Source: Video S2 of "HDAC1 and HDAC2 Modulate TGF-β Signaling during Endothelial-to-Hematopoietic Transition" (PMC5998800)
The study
The authors differentiate mouse embryonic stem cells to blood in culture. FLK1+ mesodermal progenitors give endothelial cells, some of which (hemogenic endothelium) can become round, floating blood cells. The authors ask what the histone deacetylases HDAC1 and HDAC2 do in this step.

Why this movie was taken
It shows the culture with both genes deleted; a companion movie shows the control. In this system floxed Hdac1 and Hdac2 are deleted by tamoxifen-activated CRE, added at the FLK1+ stage. FLK1+ cells were replated and filming (IncuCyte Zoom) began the next day. Grey: transmitted-light image of all cells. Green: a reagent that labels DNA in nuclei once caspase-3/7 is active, a sign of apoptosis. Single panel, 1.17 x 0.94 mm; scale bar 200 µm. The printed clock runs from day 0, 0:00 to day 1, 4:00. Two red circles mark regions; the paper does not explain them.

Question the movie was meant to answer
How do cell shape and number change in this culture, and which cells, if any, become green, when and where?

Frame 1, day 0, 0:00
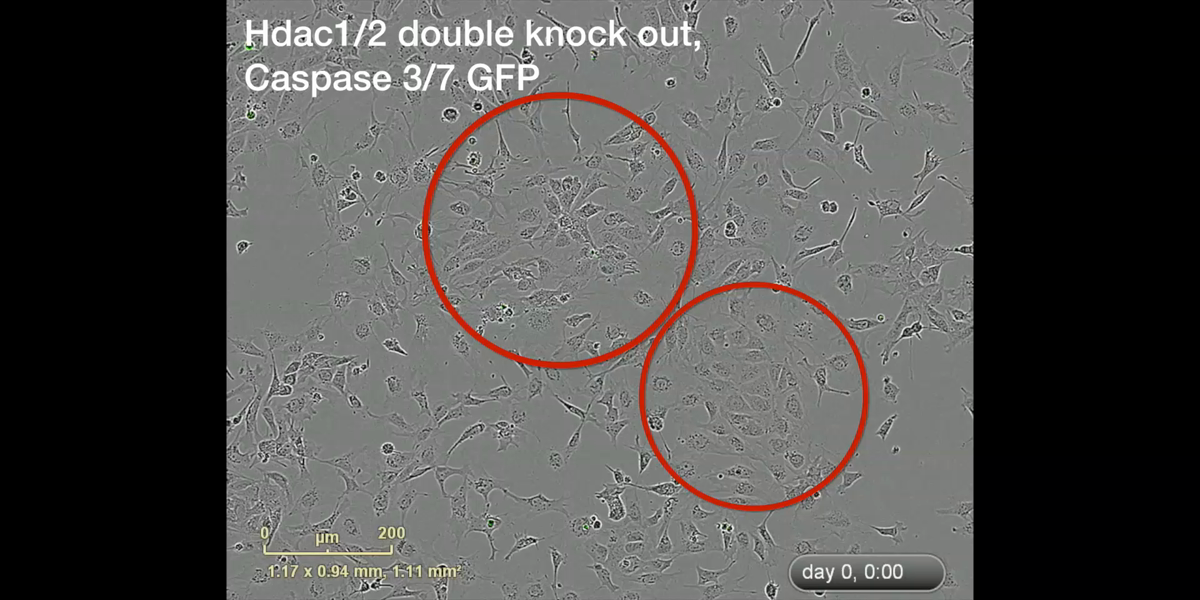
FLK1+ mesodermal progenitors have attached and are differentiating, probably into endothelial and smooth-muscle-like cells, though shape alone cannot assign identity. In this kind of culture, some endothelial cells become hemogenic: they cluster, then loosen their junctions, round up and release as blood cells, the endothelial-to-hematopoietic transition. From other work, RUNX1 drives this switch partly through GFI1 and GFI1B, which recruit LSD1-CoREST complexes containing HDAC1 or HDAC2 to silence endothelial genes. The two deacetylases largely substitute for each other, so deleting both tests whether cells can still make the switch, and whether they survive without them.

At the start, the culture is mostly adherent and alive. Spindle-shaped and branched cells with long processes lie scattered, while both circled regions hold flatter cells in closer contact, an endothelial-like arrangement most even in the lower circle. Round, refractile cells are few and mostly single; they could be emerging blood cells, dividing cells or dying ones. Caspase-3/7 signal marks only a handful of cells, including a granular clump in the upper circle that looks like fragmenting cells. Apoptosis is therefore already present but rare. Deletion began earlier, but remaining HDAC protein could delay its effects; this frame cannot show how much is left.

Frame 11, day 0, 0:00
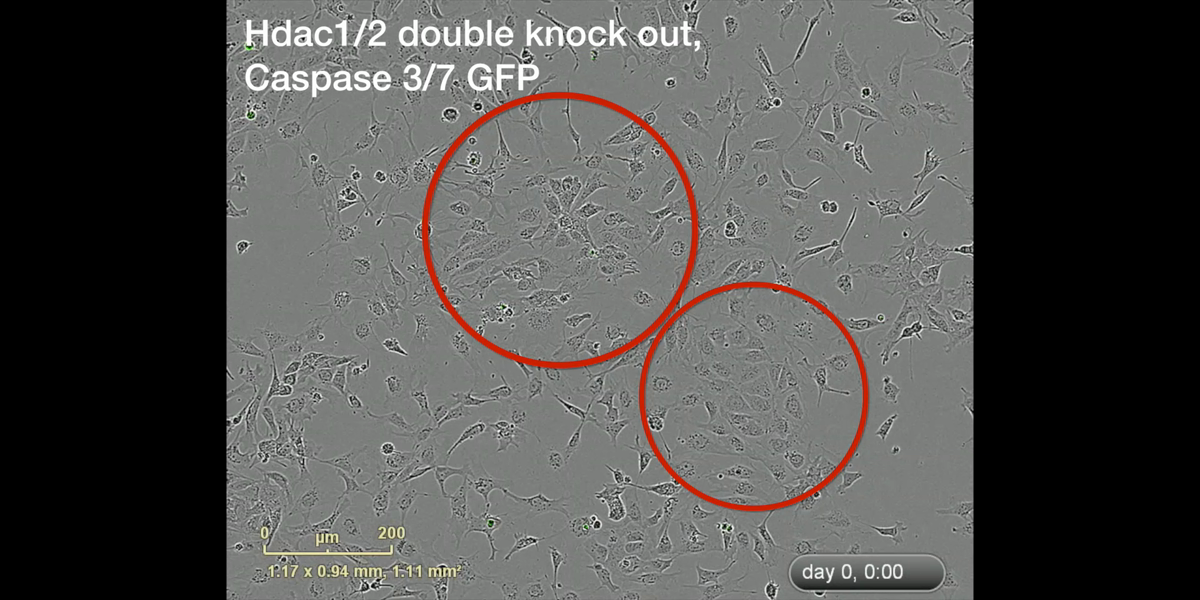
The culture has not advanced: the clock still reads 0:00, and every cell keeps its position, outline and processes, so this is the starting time point held on screen. The lack of change therefore says nothing about whether the cells are stable or resistant to apoptosis without HDAC1 and HDAC2.

The held view does refine the baseline. In the upper circle, several elongated cells converge on a compact centre, with a small caspase-3/7-positive spot beside it, separate from the fragmenting clump nearer the circle's lower edge. Apoptosis thus already touches this cell group at more than one point, while most of its neighbours remain spread and unlabelled. The converging cells could be an early endothelial cluster, but their shape alone cannot show whether any are hemogenic. The lower circle's flat, contacting cells show no clear caspase signal, which makes them a useful reference for later loss or rounding.

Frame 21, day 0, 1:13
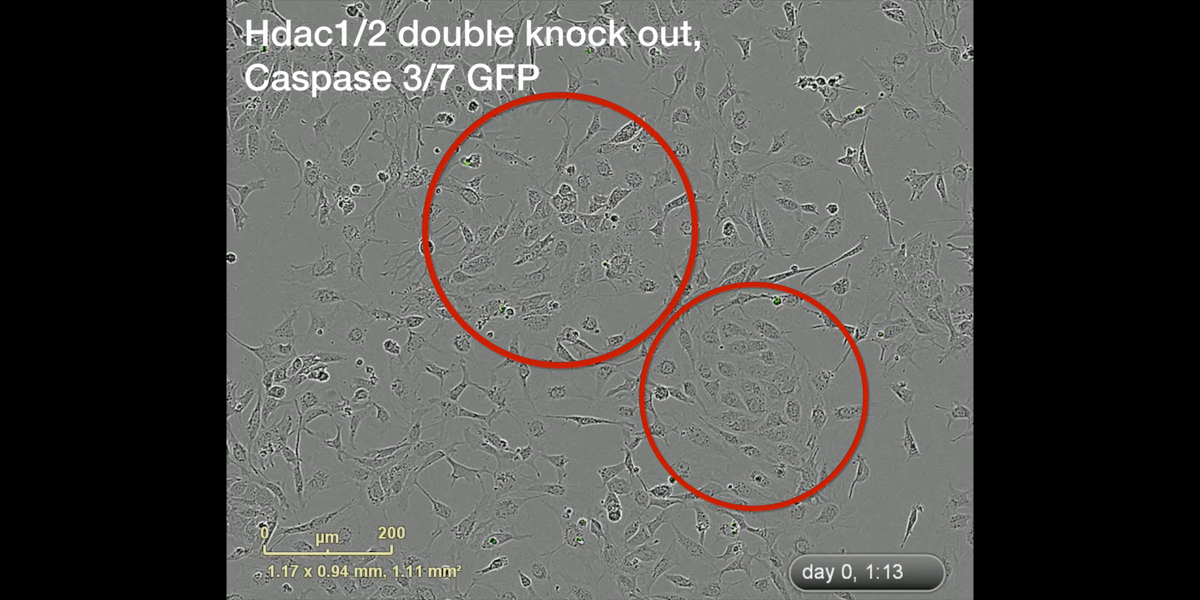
The adherent cells are still motile and mostly alive without HDAC1 and HDAC2, while apoptosis remains confined to scattered cells. Over this single 73-minute step, many spindle-shaped cells shift position and redraw their processes, so adhesion and cytoskeletal remodelling still work. In the upper circle, cells at the convergence point now form a tighter knot of rounder, more refractile cells without clear caspase-3/7 signal. They have probably contracted and loosened their hold on the dish, which fits early endothelial-to-hematopoietic transition but also division or stress before death.

Caspase signal now marks a round cell near that circle's upper-left edge and a compact cell at the lower circle's upper margin, beside an elongated neighbour. The lower circle's flat cells otherwise stay spread and in contact. Outside the circles, a row of unlabelled refractile bodies has appeared; these could be fragments or a drifting clump, since rounding alone does not establish apoptosis or blood identity.

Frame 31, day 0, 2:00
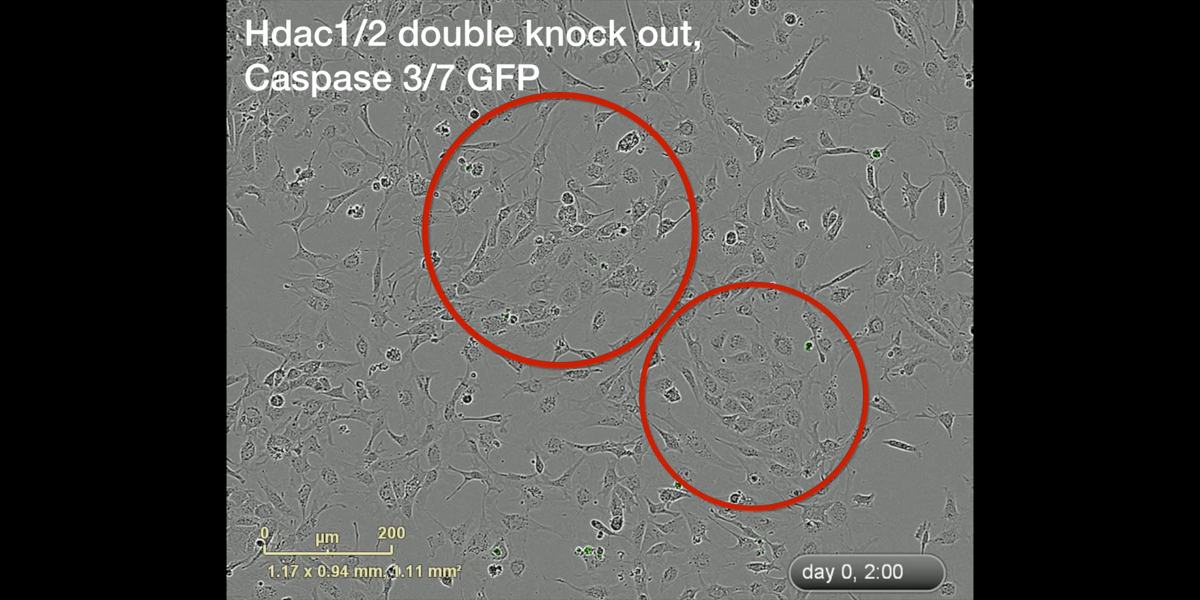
Some cells of the upper circle's knot stay rounded while others re-spread, and none has been released. Within this 47-minute step the knot has only partly opened: one round, refractile cell now sits against a compact, lobed, rounded mass, with elongated neighbours beside them, and neither carries caspase-3/7 signal. The cells that re-spread fit reversible contraction or crowding, but those still rounded could be early in the endothelial-to-hematopoietic transition, dividing or stressed. Near that circle's upper-right edge, an elongated cell seems to have become a compact, lumpy body without caspase-3/7 signal, so its fate is open.

Apoptosis continues in scattered cells. Below the circles, weak caspase signal has become a group of labelled fragments, probably a dying cell breaking into apoptotic bodies. Other labelled round cells sit against elongated neighbours, one inside the lower circle and one to the upper right; neighbours may be pulling or engulfing dead cells, but contact alone does not show this. Most flat cells in the lower circle remain attached and unlabelled. The row of refractile bodies has gone, favouring a loose, drifting clump.

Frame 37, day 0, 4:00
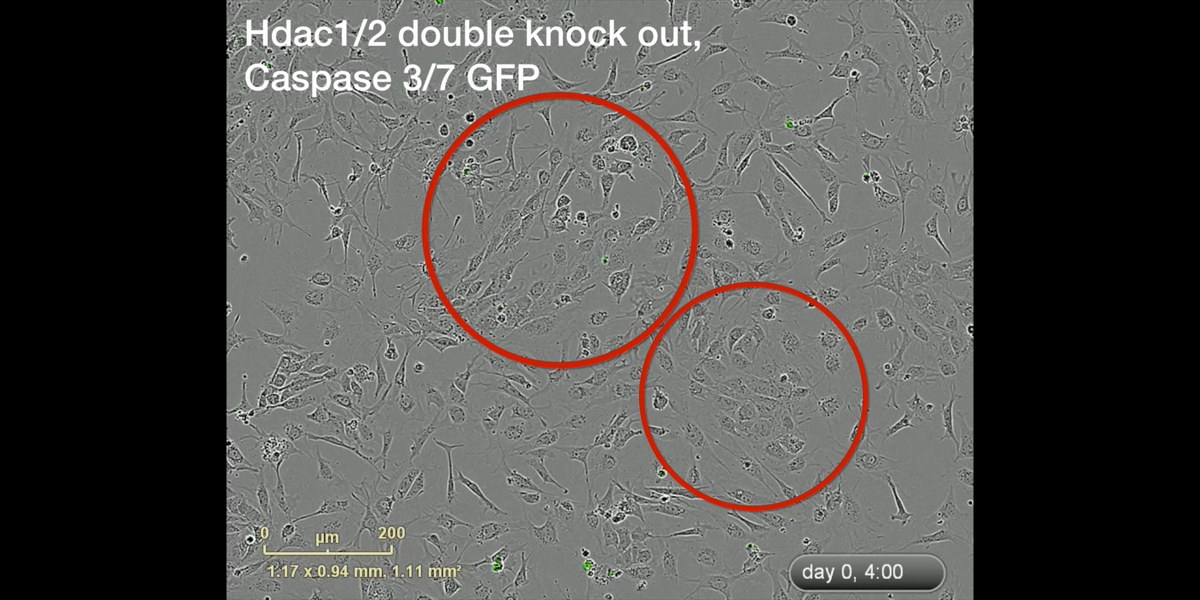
Cells without HDAC1 and HDAC2 are still mostly adherent and motile, while apoptosis starts and clears in isolated cells rather than spreading. Over these two hours, spindle-shaped cells outside the circles move and re-extend long processes, and cells in the upper circle line up more in parallel. At that circle's centre, the round cell and the lobed mass beneath it, if the same cells as at 2:00, remain compact and unlabelled, with small dark round bodies now nearby.

The lumpy body near that circle's upper-right edge is now rounder and still lacks caspase-3/7 signal, with other rounded cells beside it. Persistence for two hours makes simple mitotic rounding less likely, though neighbours could be daughters; early blood-cell rounding or death before caspase activation remain possible.

The labelled cell inside the lower circle has gone, probably detached or engulfed, while the cells around it stay spread and unlabelled. Outside, a newly labelled body sits at the end of a beaded strand near a branched cell, suggesting fragmentation. Signal also strengthens in a cell below the circles. There is still no clear release of a blood-cell cluster.

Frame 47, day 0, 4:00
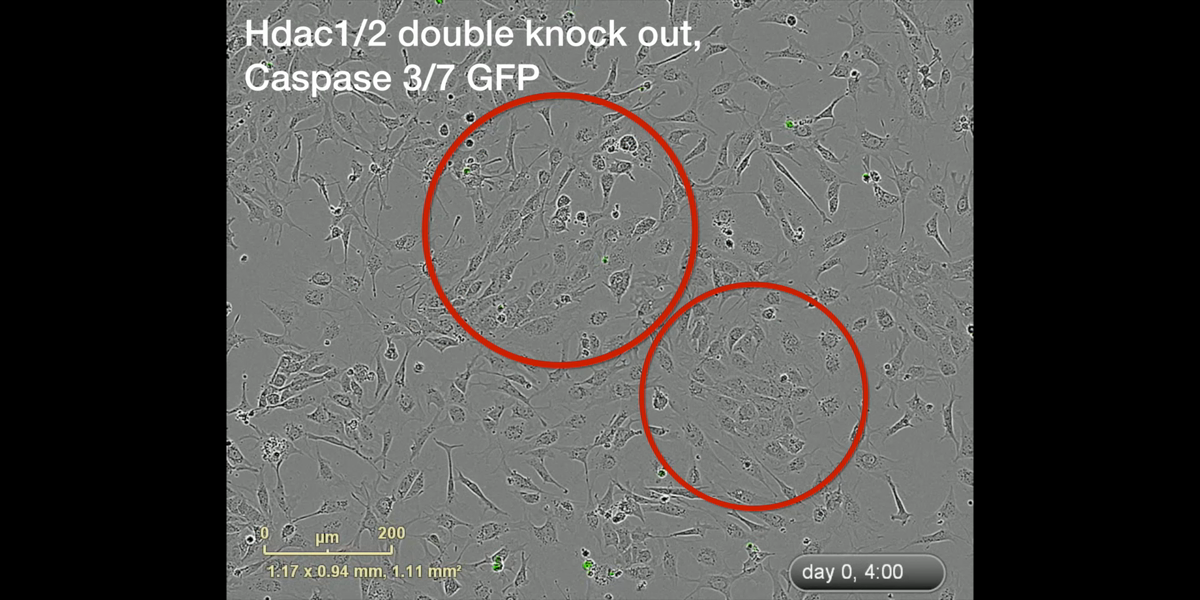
The culture has not advanced: the clock still reads 4:00 and every cell keeps its shape, position and caspase-3/7 signal. The hold therefore says nothing about whether cells lacking HDAC1 and HDAC2 are stable, or how long a rounded or apoptotic state lasts.

At this time point, rounding and caspase activity are largely separate. In the upper circle, several round, refractile cells near the centre and upper right lack signal, while a small labelled body lies among spread neighbours. The unlabelled cells could be early blood-like cells, dividing cells or cells dying before caspase activation; release or later labelling would help separate these.

The lower circle's cells look spread and in contact, but thin cell edges are faint in transmitted light, so the continuity of the sheet cannot be checked. A labelled round body sits at that circle's lower-left margin; one was already there at 1:13 and 2:00, alongside the labelled cell then seen inside the circle, so it is unlikely to be that cell displaced. Detachment or engulfment remains the better guess for the missing cell.

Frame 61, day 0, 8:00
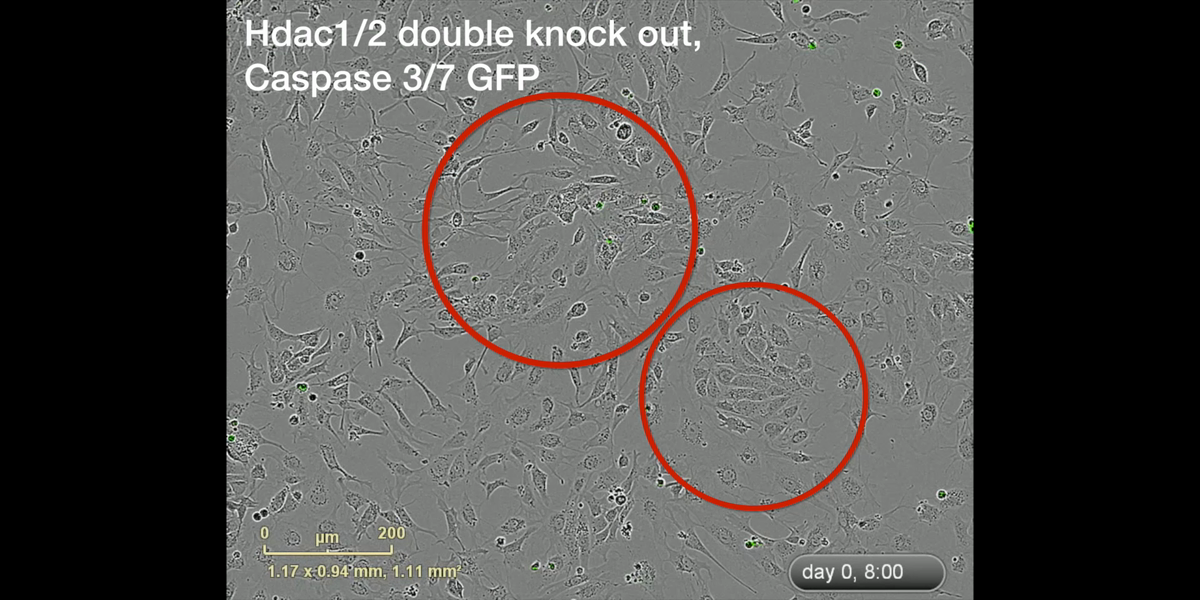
Rounded cells at the centre of the upper circle have probably re-spread, and caspase-3/7-positive bodies now lie among the crowded cells there. At 6:00 the round cell and its lobed partner were still compact and unlabelled; by 8:00 a broad, granular, partly rounded group lies at their place. Rounding that lasts about four hours without caspase signal is too long for ordinary mitosis, and it did not lead visibly to release or death. Several small labelled bodies lie along this group, with another over a granular cell just below, where one labelled body was seen at the last time point. Some cells here are therefore dying, but the overlap could also reflect neighbours binding or engulfing apoptotic bodies.

Near the upper-right edge, a group of round cells was present at 6:00; at least one large round cell remains, still unlabelled. If it is the same cell, four hours makes mitosis unlikely, though blood identity remains unproven.

In the lower circle, a rounded pair at 6:00 is gone by 8:00 among spread, unlabelled cells, which fits division and re-spreading. These cells now form a more compact patch, suggesting that adhesion persists without HDAC1 and HDAC2, although residual protein could contribute. No clear blood-cell release is visible.

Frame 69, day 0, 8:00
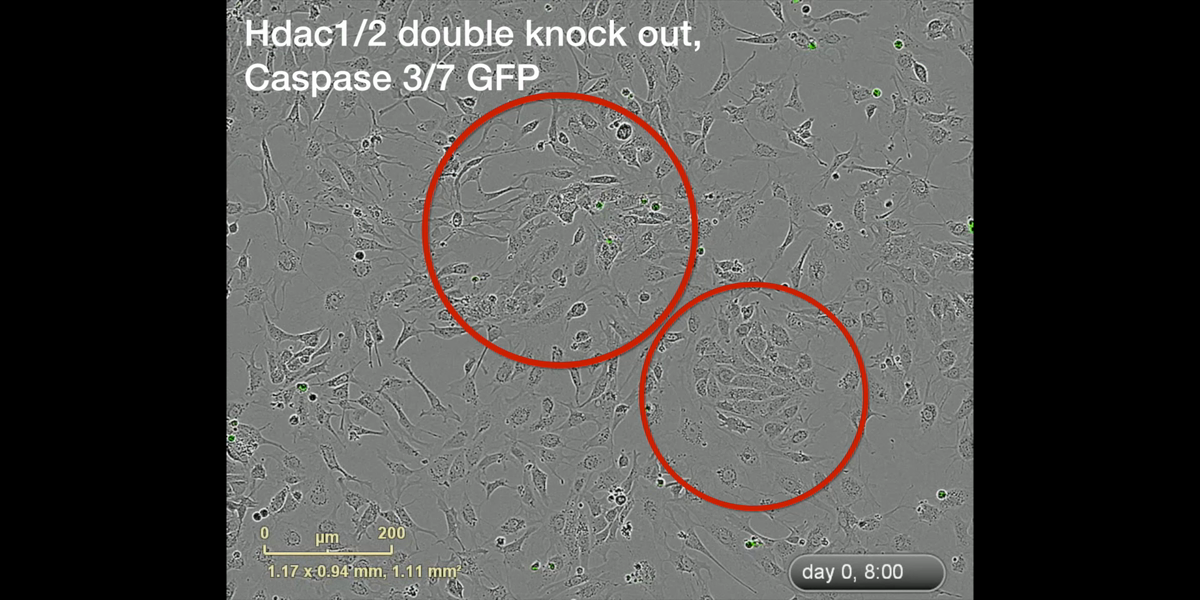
The culture has not advanced: the clock still reads 8:00 and every cell keeps its shape, position and caspase-3/7 signal, so the hold says nothing about whether the upper-circle cluster is stable or dying.

Most of the granular cells in that cluster carry no signal themselves; caspase activity sits in a few small, compact bodies at their edges. In the granular cell just below, the signal is a small spot toward one end rather than a whole labelled nucleus. This fits a bound or engulfed apoptotic body at least as well as death of that cell, and its vacuole-like texture could reflect engulfment or stress. A second granular group at the circle's lower left has only one labelled spot nearby. Labelled bodies therefore lie near crowded cells, but scattered deaths continue outside too.

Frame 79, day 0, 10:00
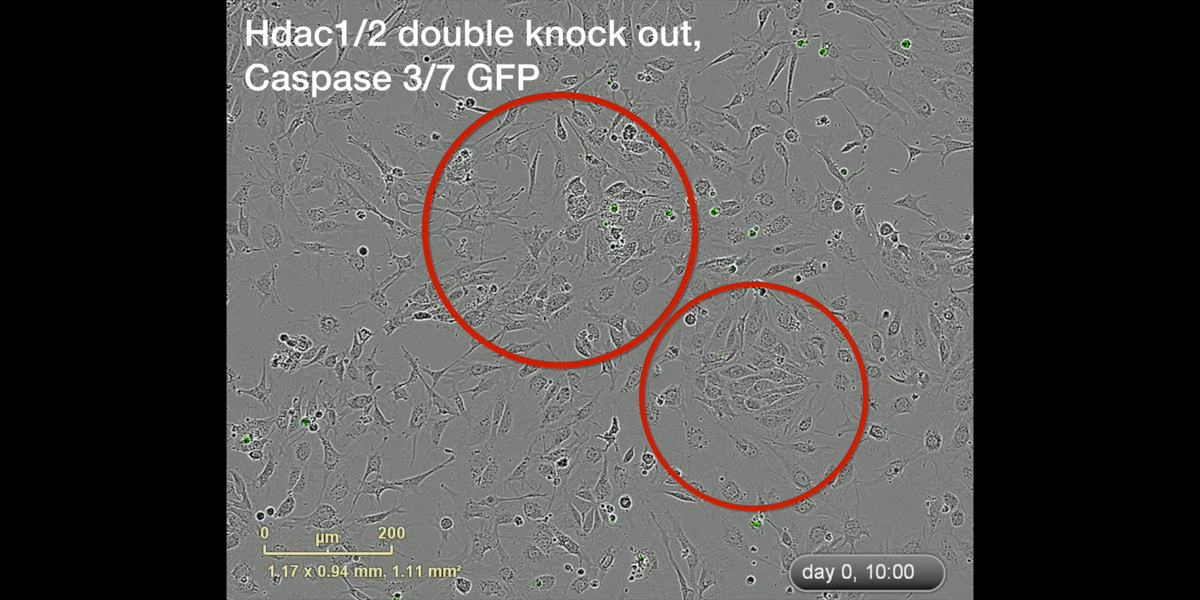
Caspase-3/7 activation is still hitting individual cells, now including a few in the space just right of the upper circle, where three compact labelled bodies lie against or close to unlabelled, granular cells. Such contacts fit neighbours binding or clearing apoptotic cells, but uptake is not visible.

In the upper circle, the granular cluster has resolved into a tight, grape-like group of rounded, unlabelled cells beside spread cells strewn with refractile and labelled bodies. The granular cell below, if the same one, still has no labelled nucleus, which supports a bound or engulfed body over its own death. The large round cell near the upper-right edge also persists unlabelled but now looks lumpy, favouring blebbing or stress over healthy blood-cell rounding.

Another bunch of rounded, unlabelled cells has formed at the culture's far left, so rounding is not special to the circles. In the lower circle, cells elongate and pack closer; the only signal is a faint streak, unlike a labelled nucleus. Adhesion there persists.

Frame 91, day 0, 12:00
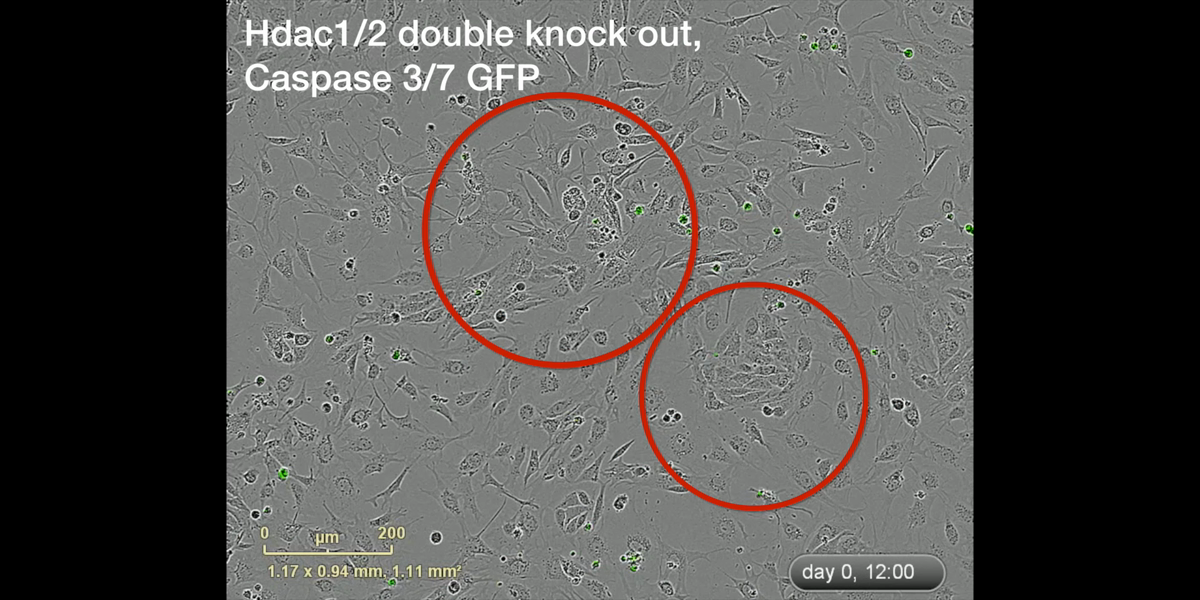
Caspase-driven death continues in single cells and reaches the lower circle's margins, while its central cells stay attached and pack into a tighter, endothelial-like patch. Labelled bodies now lie just inside its upper and lower edges, and the patch itself shows only a speck of signal. Small round, unlabelled cells beside it could be dividing, loosening or dying.

In the upper circle, the grape-like group has compacted into a smooth-edged, lobed mass, probably several cells adhering strongly or one swollen, vacuolated cell. It carries no signal and releases no round cells, so blood-cell emergence remains unsupported. Beside it, cells have drawn into a narrow strand among refractile debris, consistent with contraction, and larger labelled bodies now lie toward the circle's right edge. The large round cell near the upper-right edge, if the same one, still lacks signal, making imminent apoptosis less likely.

The far-left bunch has partly flattened, so its rounding was at least partly reversible rather than committed release or death.

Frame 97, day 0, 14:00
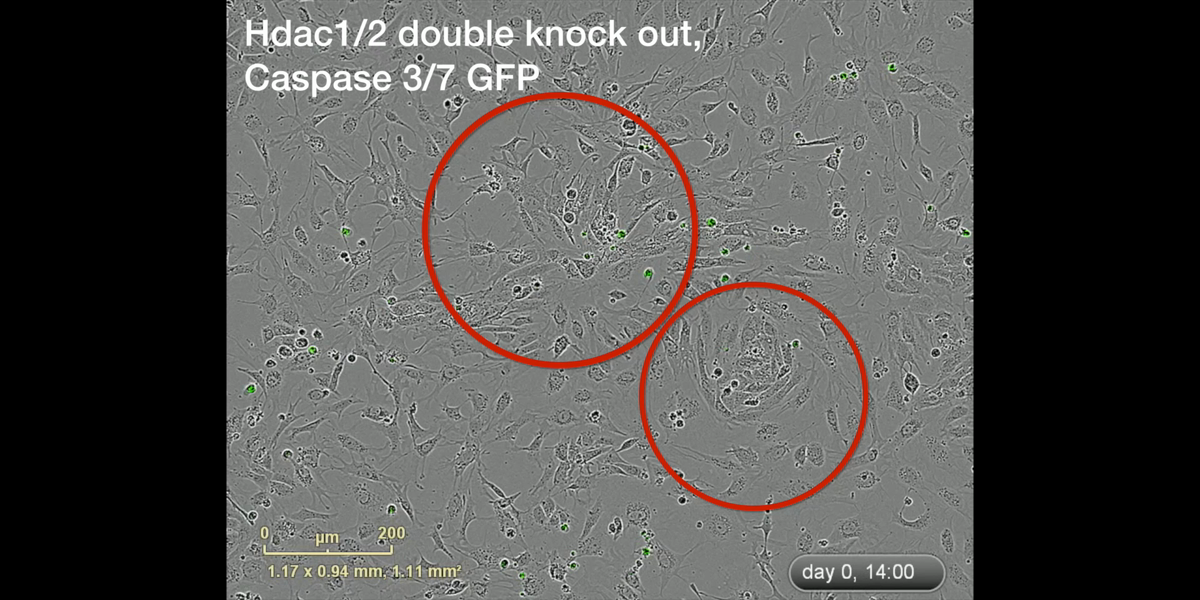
The lower circle's cells are now organising collectively: elongated cells curve around a granular core in a whorl, where a looser patch lay two hours ago. Adhesion and actomyosin tension probably align neighbours around the contracting centre, so cells in this knockout culture can still assemble an endothelial-like cluster. The core holds small refractile bodies, perhaps rounding cells or debris, but caspase-3/7 signal is limited to a speck and a compact body at its edge.

In the upper circle, the lobed mass is gone, and a few separate, round, unlabelled cells lie where it was, among elongated neighbours. It was therefore probably a loosely held group rather than one swollen cell; its cells may have separated, re-spread or floated off. This could be limited blood-cell release, but no free-floating blood cluster has formed. Nearby, a labelled round body ends in a thin tail, consistent with an apoptotic cell retracting from its last attachment. Death remains scattered.

